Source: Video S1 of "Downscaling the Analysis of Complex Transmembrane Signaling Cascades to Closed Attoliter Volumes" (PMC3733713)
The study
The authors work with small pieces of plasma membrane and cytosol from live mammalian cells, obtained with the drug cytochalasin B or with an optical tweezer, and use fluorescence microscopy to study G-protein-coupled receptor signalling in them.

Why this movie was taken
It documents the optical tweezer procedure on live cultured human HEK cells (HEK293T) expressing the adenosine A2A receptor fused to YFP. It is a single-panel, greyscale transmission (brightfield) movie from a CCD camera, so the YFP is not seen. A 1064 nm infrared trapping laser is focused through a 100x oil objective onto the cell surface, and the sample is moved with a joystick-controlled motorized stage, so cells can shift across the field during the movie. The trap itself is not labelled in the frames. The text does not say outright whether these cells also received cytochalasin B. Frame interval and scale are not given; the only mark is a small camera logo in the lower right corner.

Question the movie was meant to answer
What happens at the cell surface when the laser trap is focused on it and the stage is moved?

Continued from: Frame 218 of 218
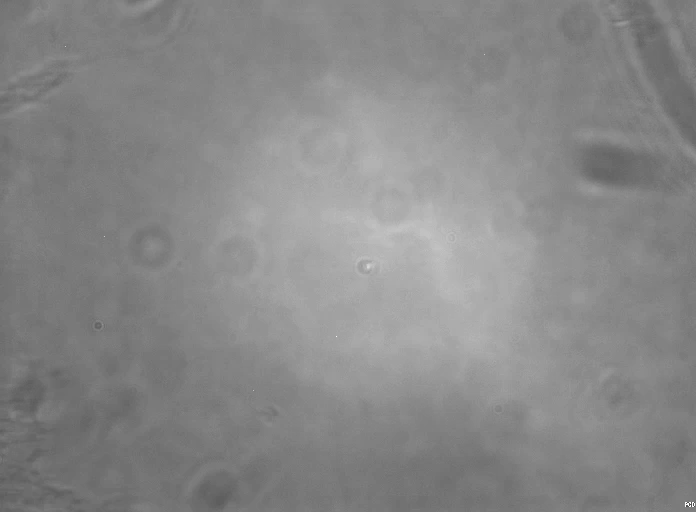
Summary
HEK293T cells hold their bilayer against an actin cortex through linker proteins, while adhesions fix the cell to the glass. Pulling membrane away therefore requires local failure of the membrane-cortex links before the adhesions give way. Through frame 51 the cells only rode with the stage, and a small round body already sat inside a rounded lobe of the cluster's margin. Between frames 65 and 69 that body brightened nearly threefold, probably as the trap caught it. As the stage carried the cells away, the lobe lengthened (frame 82), narrowed to a neck (frame 88) and thinned to a strand (by about frame 100). A straight, faint line then joined margin and packet while the span grew to more than ten packet widths. It grew fainter but was still traceable to about frame 176; by about frame 185 it could no longer be followed to the packet. The bilayer had probably peeled from the cortex and flowed into a tube. By frame 218 the packet stood alone while most of the cluster had left view. The cells otherwise kept their junctions and spread shape, without visible blebbing. A round object that crossed the lower cell and left its edge near frame 88 was probably a free vesicle or particle. The stage moved the cells about 1.3 pixels per frame at first and 5 to 6 near frame 200, but the frame interval is unknown, so I cannot give true rates.

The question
The movie answers this partly. A small piece of the cell surface is held still while the cell is moved away: a lobe of the margin stretches, forms a neck, and extends a thin tether to a rounded packet, which ends far from the cell. Frames 79 to 106 show the extraction most clearly, frames 106 to 176 show the lengthening tether, and frames 185 to 218 show the packet staying in place with no traceable connection. The stretching lobe and neck argue for a real mechanical hold, although the trap itself is unlabelled and some brightness may be scattered laser light. Tether breakage and resealing were not seen, and brightfield cannot show receptors or signalling.

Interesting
First, the captured body and its lobe were on the margin by frame 51, before the body brightened. The trap may preferentially take existing blebs or vesicles, whose cortex and composition could differ from the average membrane. I am moderately sure. Imaging A2A-YFP, a membrane dye and labelled actin before trapping, with and without cytochalasin B, would test this.

Second, the broad neck gave way to a thin strand between about frames 88 and 100. This could mark the bilayer detaching from its cortical linkers. The shape change is fairly certain, its cause is not, and tethers from several brain cell types and macrophages do contain F-actin [PMC3701085]. Force measurements with ezrin inhibited or constitutively active would test it.

Third, the tether seems to have survived to about frame 176, at more than ten packet widths and about three times the early pulling speed per frame, without coning or visible distortion of the cell margin. The cell probably supplied its membrane from surface reserves. I am fairly sure the tether was there to about frame 176, and unsure whether it later broke or only faded. Fluorescent membrane imaging with a tension probe could show the supply and any break, and calcium imaging could reveal a wound.

